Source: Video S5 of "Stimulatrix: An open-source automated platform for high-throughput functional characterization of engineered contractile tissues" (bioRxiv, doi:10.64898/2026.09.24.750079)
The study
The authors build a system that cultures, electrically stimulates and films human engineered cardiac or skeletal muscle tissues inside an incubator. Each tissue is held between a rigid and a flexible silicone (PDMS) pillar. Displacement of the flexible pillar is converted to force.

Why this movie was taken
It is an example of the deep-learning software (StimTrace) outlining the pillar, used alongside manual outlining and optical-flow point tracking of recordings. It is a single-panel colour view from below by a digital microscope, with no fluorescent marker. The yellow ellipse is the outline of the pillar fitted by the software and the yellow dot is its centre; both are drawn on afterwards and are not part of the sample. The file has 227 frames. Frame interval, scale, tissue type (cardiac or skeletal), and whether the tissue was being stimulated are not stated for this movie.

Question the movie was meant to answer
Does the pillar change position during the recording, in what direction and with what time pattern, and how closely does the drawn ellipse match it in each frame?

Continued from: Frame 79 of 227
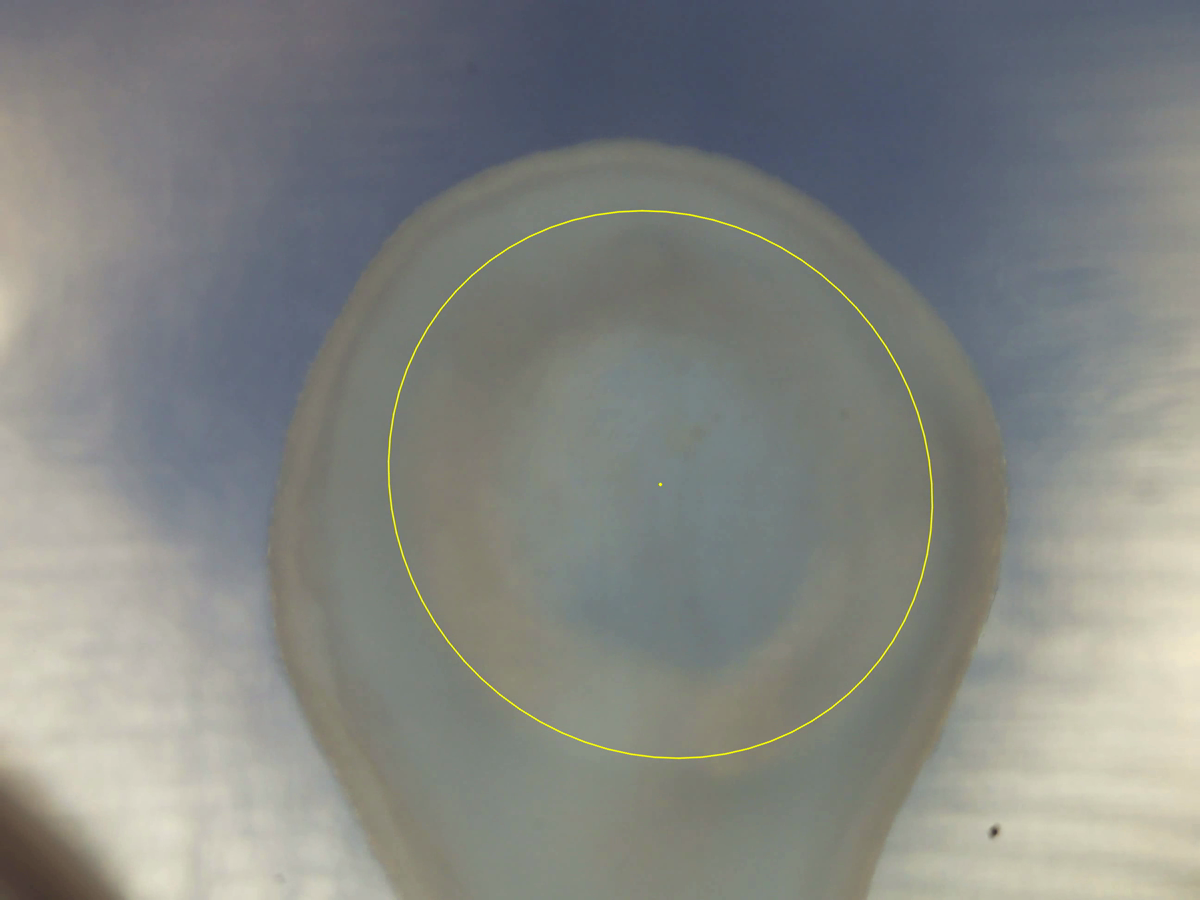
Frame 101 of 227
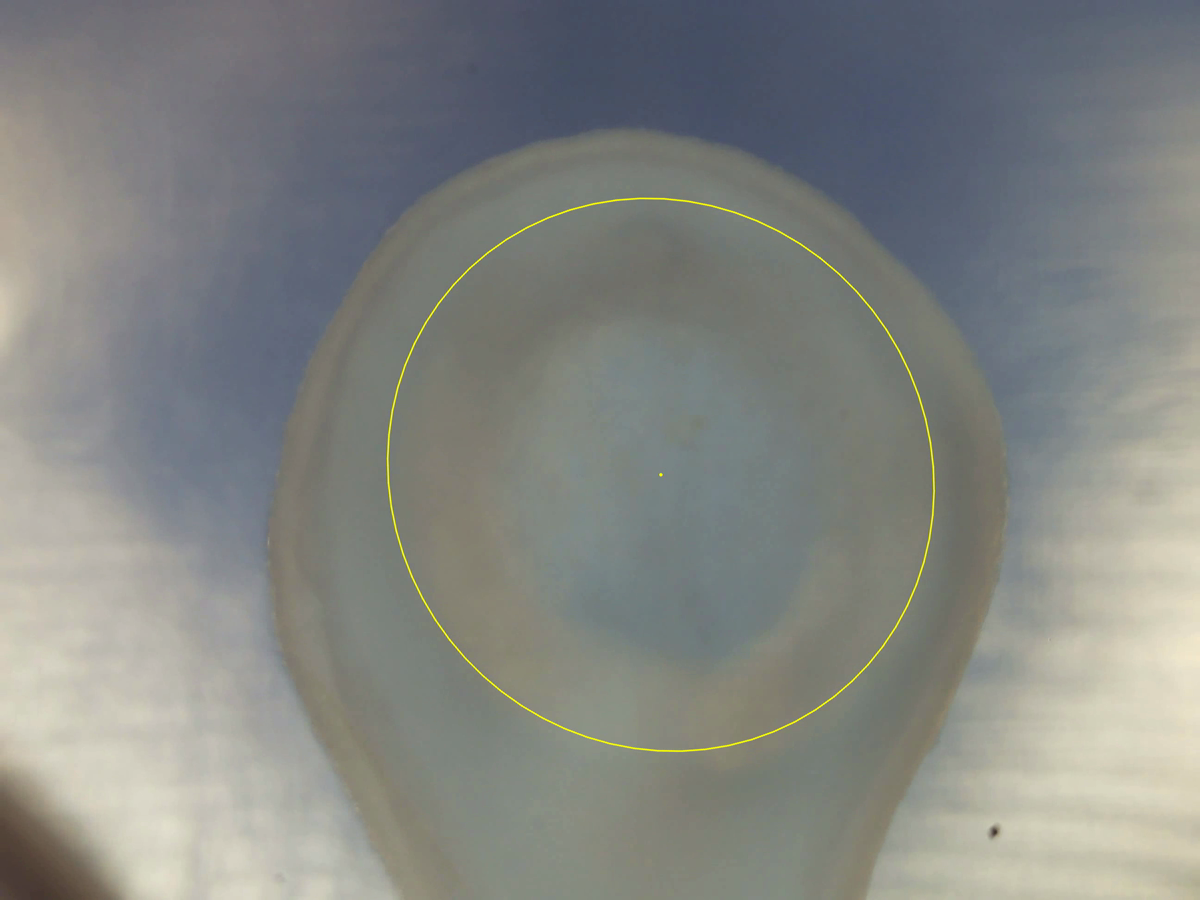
The muscle relaxes from its third twitch, rests, then starts a fourth. The pull peaks in frames 80–81 at about 7% of the ellipse's width. By frame 83 the pillar has gone more than halfway back, and by frames 86–90 its centre is at rest. Calcium removal and cross-bridge detachment again let the pillar's recoil re-stretch the tissue fully.

The tissue stays at baseline through frame 98, begins to edge toward the band in frames 99–100, and has drawn the pillar about 3.5% from rest at frame 101, on the rising stroke.

Onsets are now spaced roughly 23, 38 and 23 frames. The short spacing recurs almost exactly, but the long one falls well short of double, so one missed beat on a fixed clock fits poorly. Irregular spontaneous beating, uneven stimulation or lost frames remain possible.

A mark inside the paler zone moves with the pillar, supporting the tracking. The ellipse is about 2–3% short along the axis at the peak and early return, in frames 80–82, yet unchanged on the upstroke at frame 101. The shortening therefore depends on the phase of the twitch, and displacement alone, as with simple tilt, does not explain it.

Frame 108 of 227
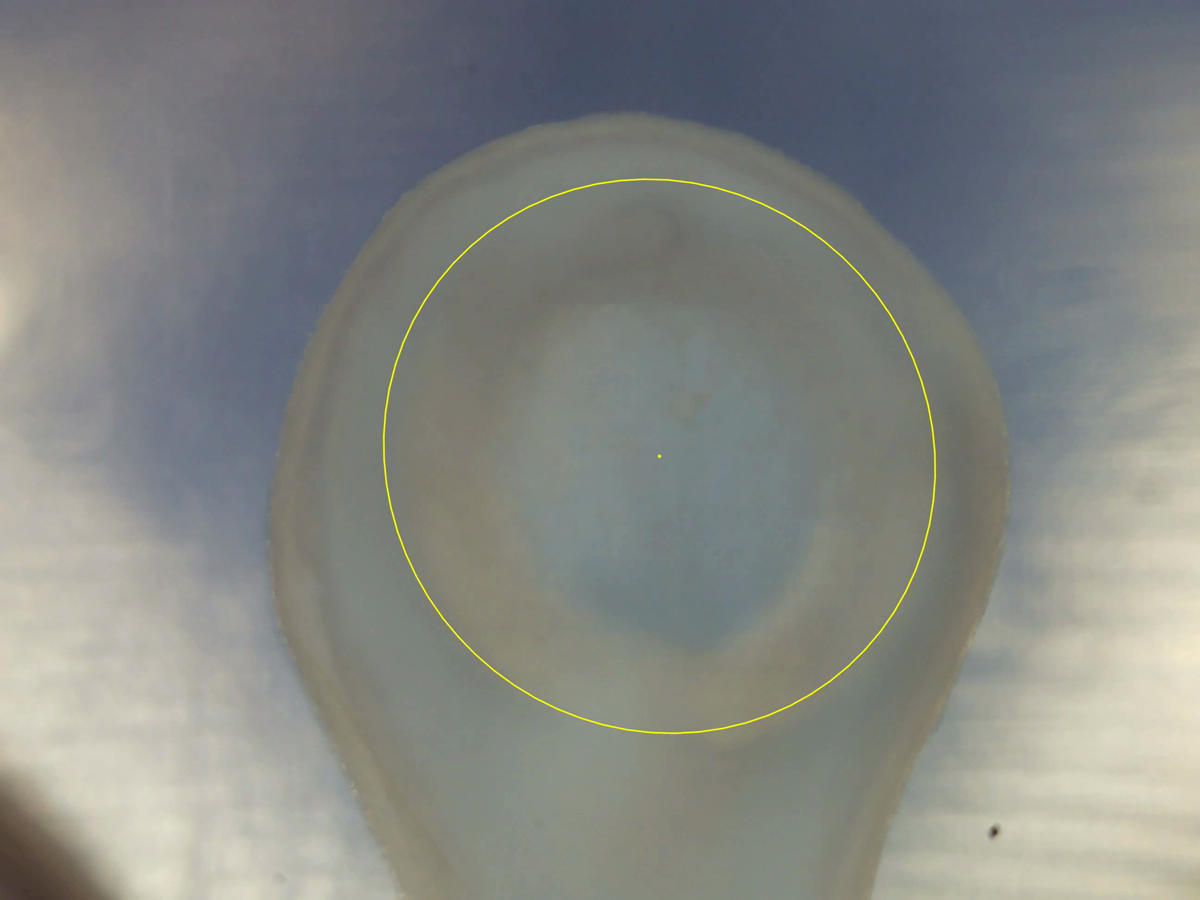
The muscle completes its fourth twitch and nearly finishes relaxing, confirming that frame 101 was on the upstroke. The pillar advances about 3% of the ellipse's width further toward the band by frame 102, slows in frame 103 about 7% from rest, and is already returning by frame 104. That peak matches the earlier ones, so the shorter rest has not visibly weakened the response. Cross-bridge pull and the bent pillar's recoil are probably close to balance near frame 103. Calcium removal then lets recoil win, first quickly, then with little movement between frames 107 and 108, within about 0.5% of rest.

The rise takes between three and four frames and the return four to five, so recoil is only slightly slower than shortening, as in the second twitch.

At frame 105 the cap trails the fitted centre by about 1% of the ellipse's width, the mark inside the paler zone lies between them, and that zone's lower edge is nearest rest. The return is thus graded along the band's axis, and the ellipse is about 3% short along that axis in frame 104. Tissue giving around the post, or a camera reading its rows in sequence, would both produce this gradient.

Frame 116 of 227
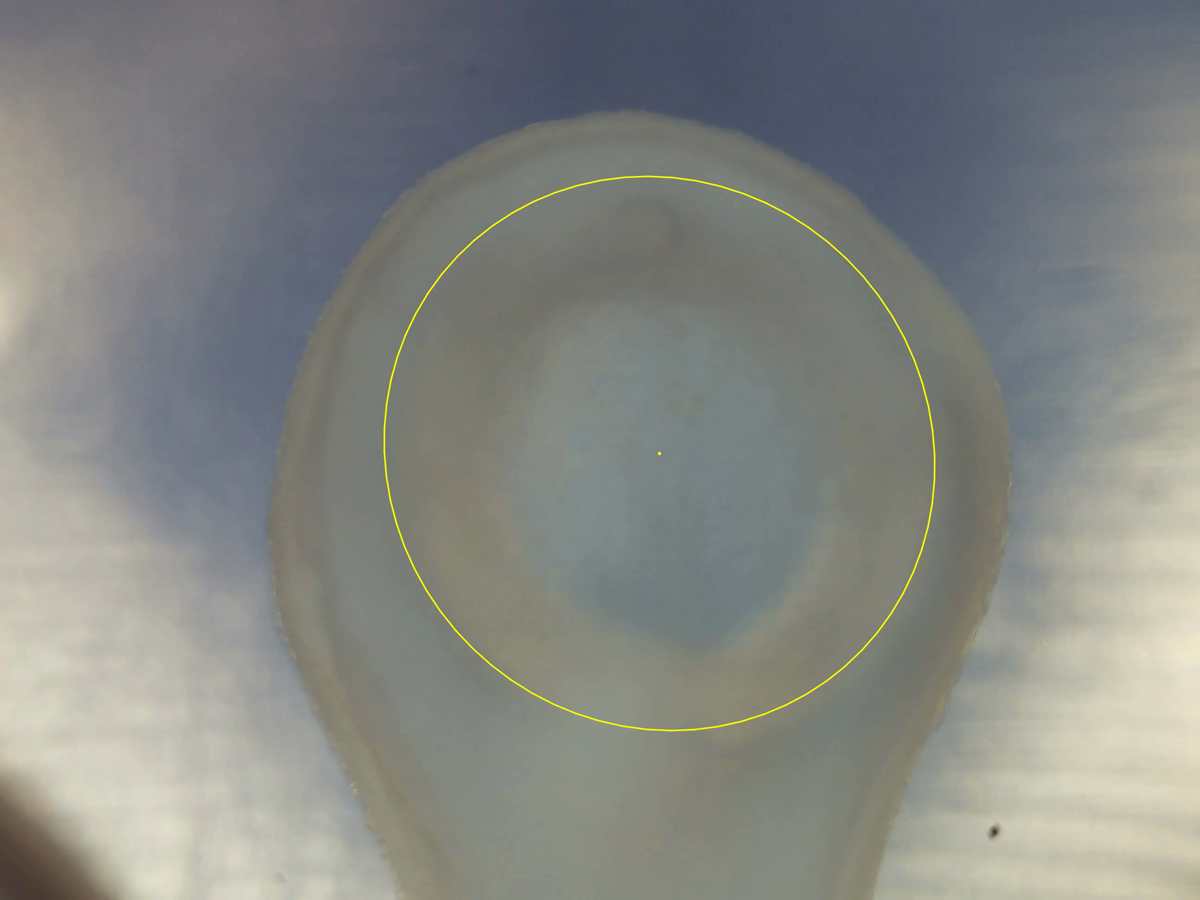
The muscle finishes relaxing from its fourth twitch and rests, with no new stroke. From frame 108 to 116 the cap, the lower edge of the paler zone, the mark inside it and the fitted centre all shift away from the band, the tissue landmarks by about 0.2–0.3% of the ellipse's width and the centre by about 0.5%. That is within the fit's own wander, but the landmarks agree with it, so a small, slow tail of re-lengthening is likely. The last attached cross-bridges are probably detaching as residual calcium is cleared, although viscous creep of the gel and silicone could also produce such a tail. Relaxation therefore looks fast at first and slow at the end, as abrupt release and gradual clearance of calcium would predict.

The ellipse's size varies only within its earlier jitter.

This pause does not yet test the rhythm: the recurring spacing of about 23 frames would start the next twitch near frames 122–123, while the longer spacing would leave the tissue quiet well beyond that.

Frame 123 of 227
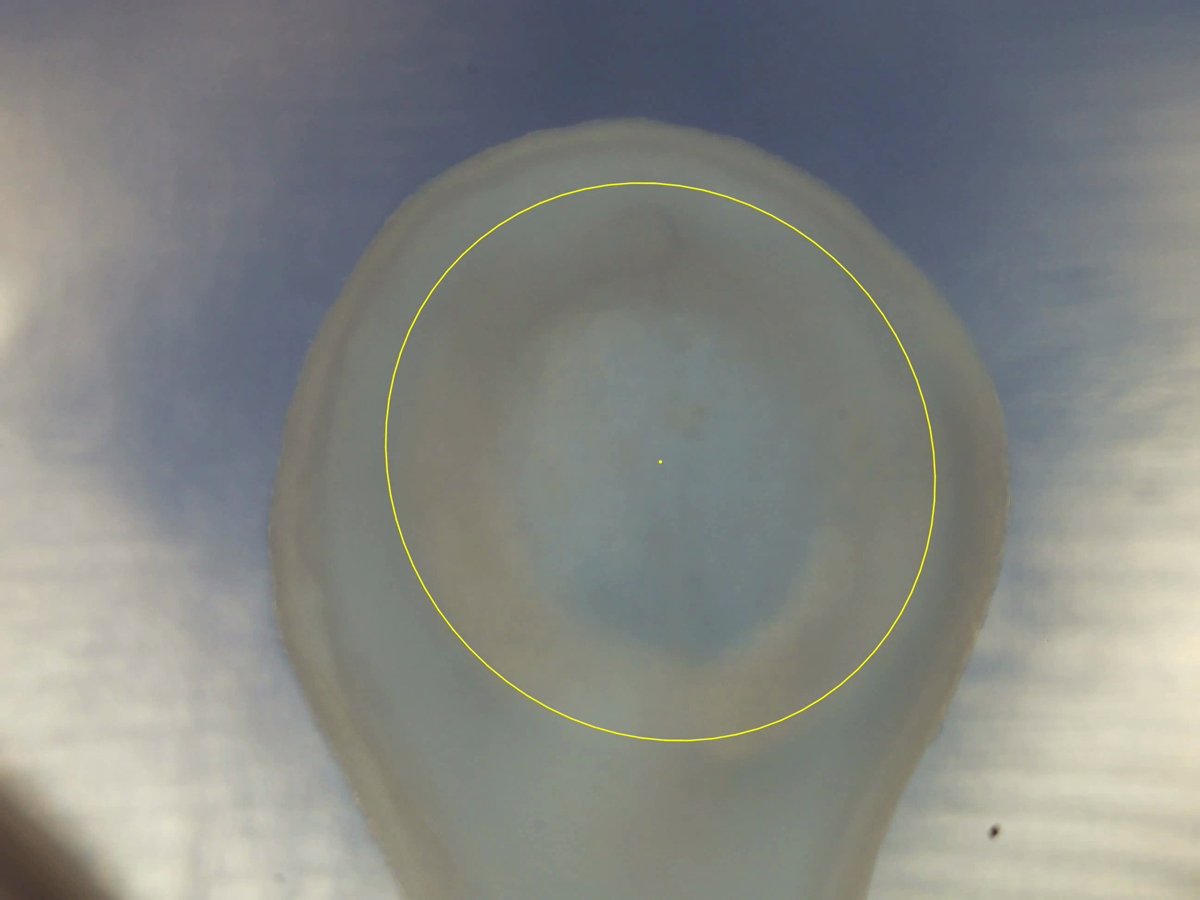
The muscle stays relaxed through frame 121, begins to pull almost imperceptibly in frame 122, and by frame 123 is clearly starting a fifth twitch. In frame 123 the fitted centre reaches about 1.5% of the ellipse's width from its frame 116 position. The mark inside the paler zone and that zone's lower edge move about 2%, and the cap about 1.4%, while a background speck stays fixed. A new calcium rise is probably engaging cross-bridges, and their pull is starting to exceed the pillar's recoil. The peak is not yet visible.

The part nearer the band again leads the cap slightly, as at the foot of the third twitch. The ellipse is slightly long along the axis, which argues further against shortening that simply follows displacement, though it is within jitter.

This onset falls where the recurring spacing predicted it, 23 frames after the fourth. Apart from one longer pause the tissue has therefore kept a steady interval, which suits either a regular pacemaker or regular stimulation with a single interruption.

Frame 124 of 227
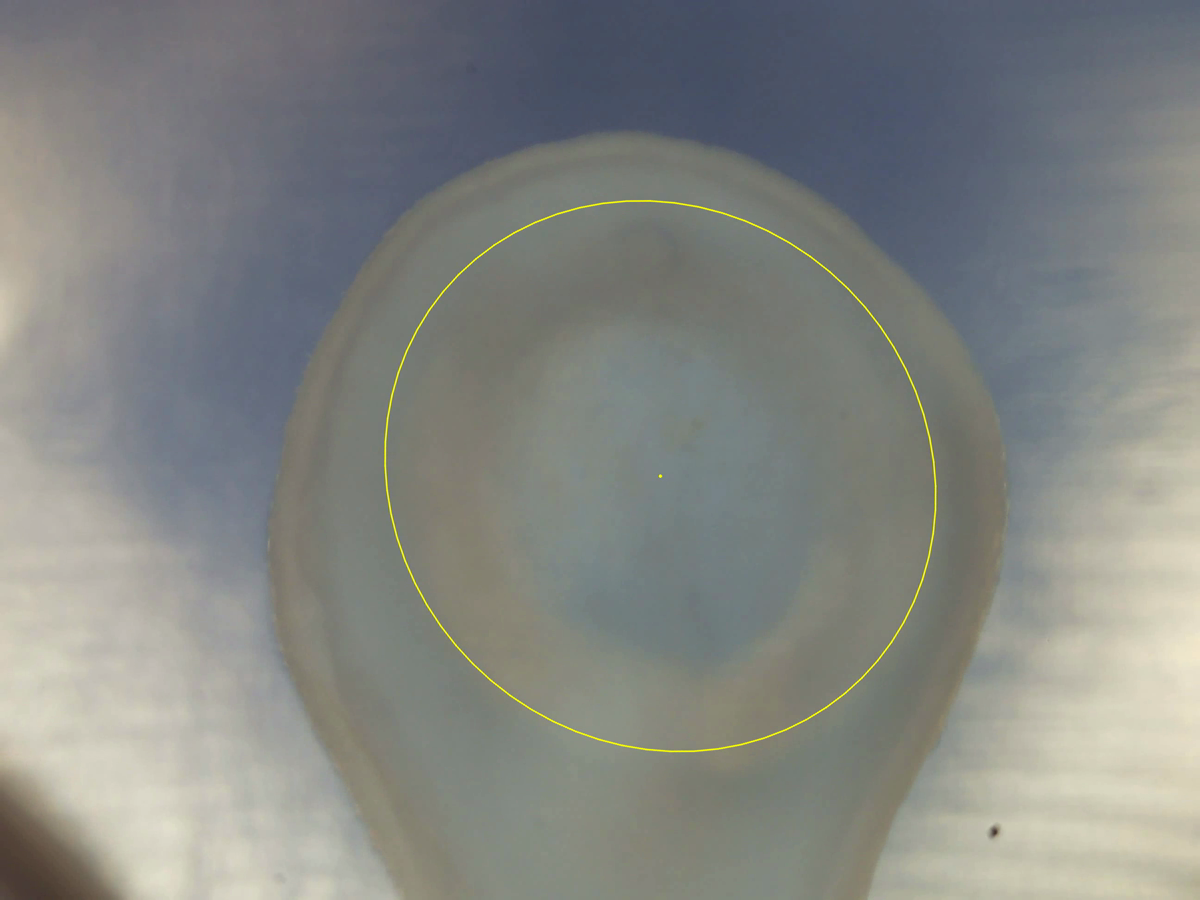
The muscle is firing its fifth twitch, which confirms that the small pull at frame 123 was the foot of a contraction and not drift. In this single frame step the tissue draws the pillar a further 2.5–3% of the ellipse's width toward the band, leaving it about 4% from rest. That step is larger than the one before, so the stroke is still accelerating, much as the third twitch did. Calcium is probably still recruiting cross-bridges, and sarcomere shortening outpaces the pillar's growing recoil. Earlier peaks reached about 7%, so this is probably mid-upstroke; no turnaround is visible.

Cap and fitted centre now advance nearly equally, and the mark inside the paler zone is up to 1% ahead of the cap, while the background speck stays fixed. The cap's delay is thus small on the upstroke compared with its lag of about 1% during the fourth relaxation. The ellipse shortens by about 1% along the axis, within jitter, so the centre remains the reliable readout.

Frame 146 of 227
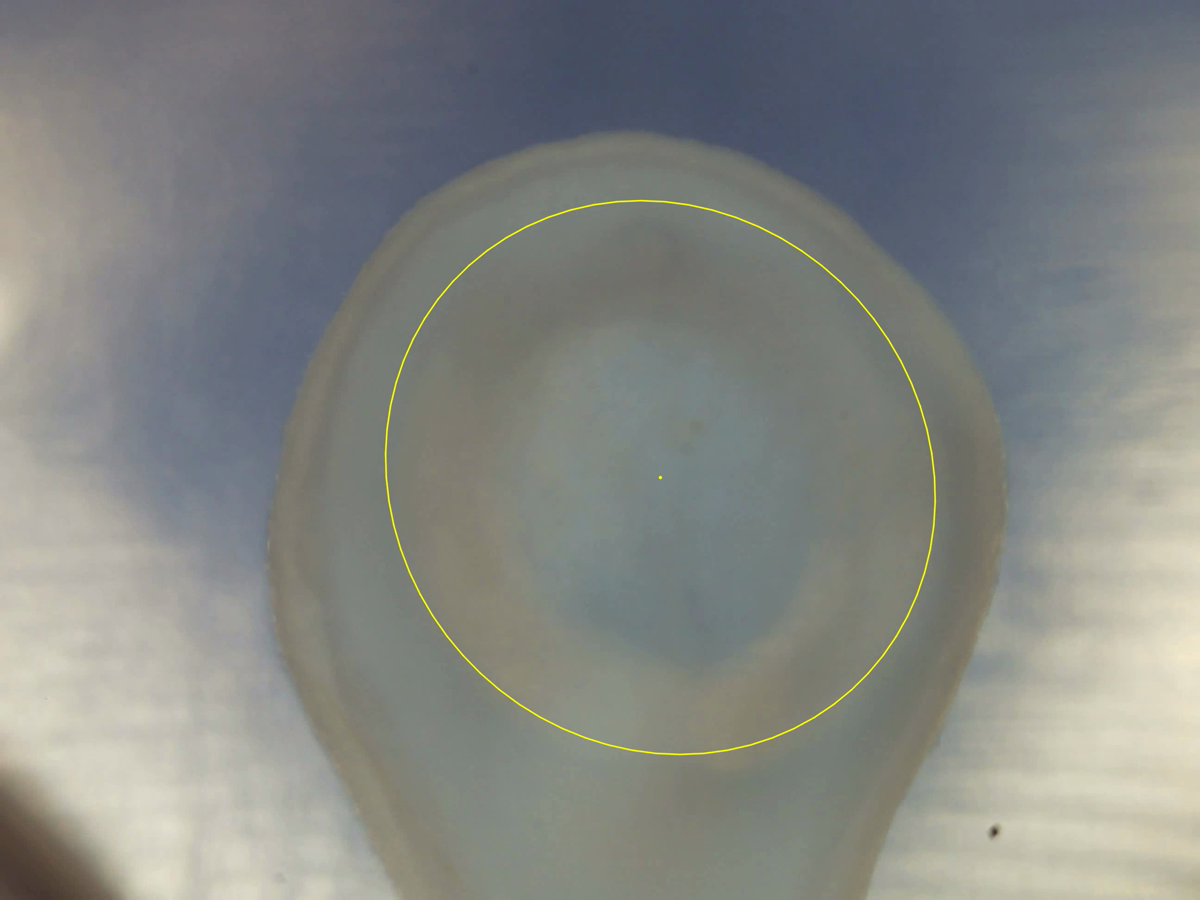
The muscle relaxes from its fifth twitch, rests, and starts a sixth. The pull peaks in frames 125–126 at about 7% of the ellipse's width. By frame 128 the fitted centre is less than half that distance from rest, and by frame 131 pillar and tissue are at baseline. They stay there through frame 143, with at most shifts within jitter. Calcium clearance has presumably let the pillar's recoil fully re-stretch the tissue. By frame 146 the centre is again about 4% toward the band, on a rising stroke.

At frames 101, 124 and 146 the centre is about equally displaced, giving 22–23-frame spacing three twitches in a row. One longer gap remains; pacing and spontaneous beating both remain possible.

At frame 128 the cap is still more than 1% behind the centre on the way back, whereas on the upstroke at frame 146 it lags by only about 0.3%. Tissue compliance or row-by-row camera readout could explain this.

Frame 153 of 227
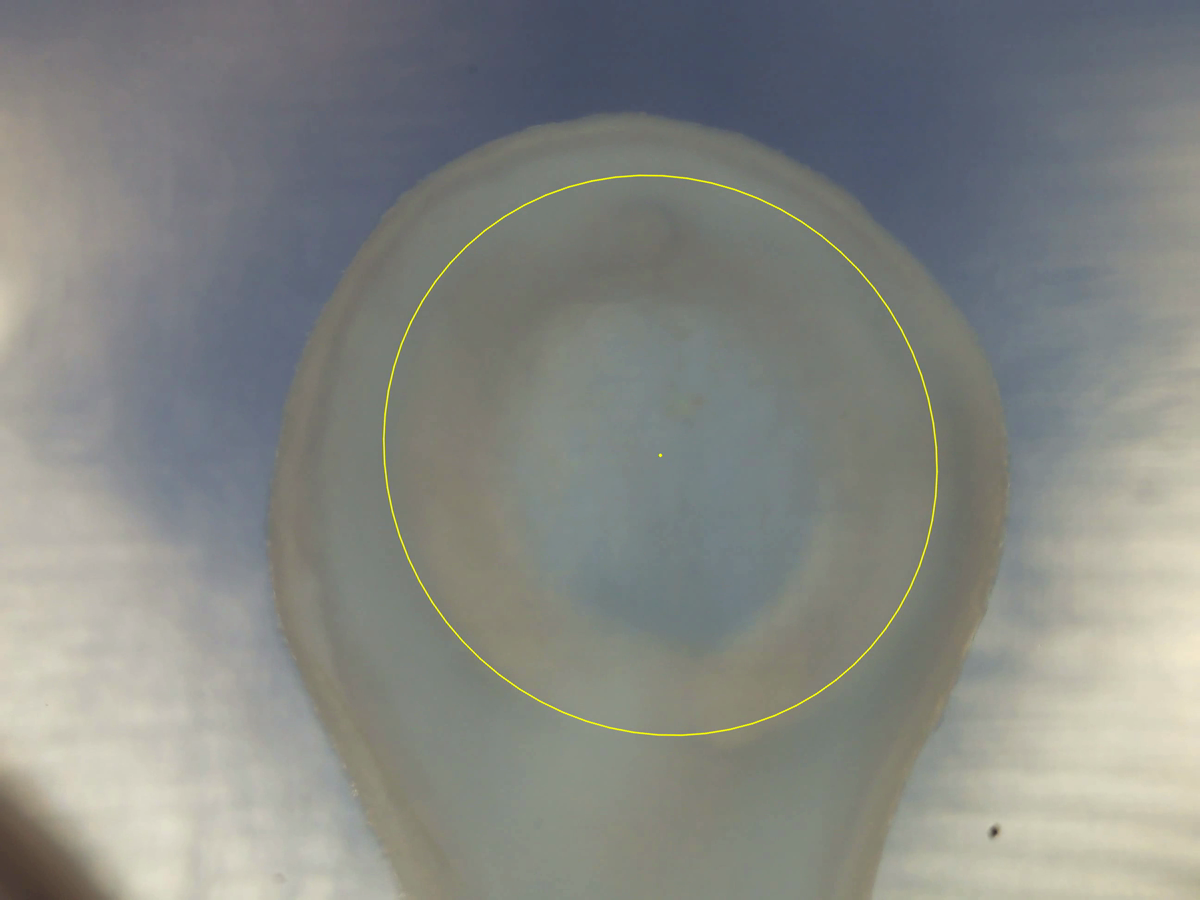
The muscle completes its sixth twitch and relaxes to rest. It draws the pillar from about 4% of the ellipse's width away from rest to a peak near 7% in frame 148, the advance slowing as recoil balances cross-bridge pull. The pillar then turns back, lies about 1.5% from rest by frame 151 and settles through frame 153. This fast fall with a slow tail fits calcium removal, with the last cross-bridges detaching late, though viscous creep could contribute. The peak matches earlier ones, so no fatigue or potentiation is evident.

This peak comes 45 frames after the fourth twitch's, with the fifth in between, supporting 22–23-frame spacing. That strengthens a regular rhythm with one longer gap, but cannot identify its source.

In frame 149 the cap again trails the fitted centre by about 1%, and the mark inside the paler zone lies between them. The ellipse is about 2% short along the axis in frames 148–149. Both have now recurred in each relaxation examined closely, so they are a repeatable feature of the return. Tissue compliance, pillar tilt or row-by-row readout could explain them.

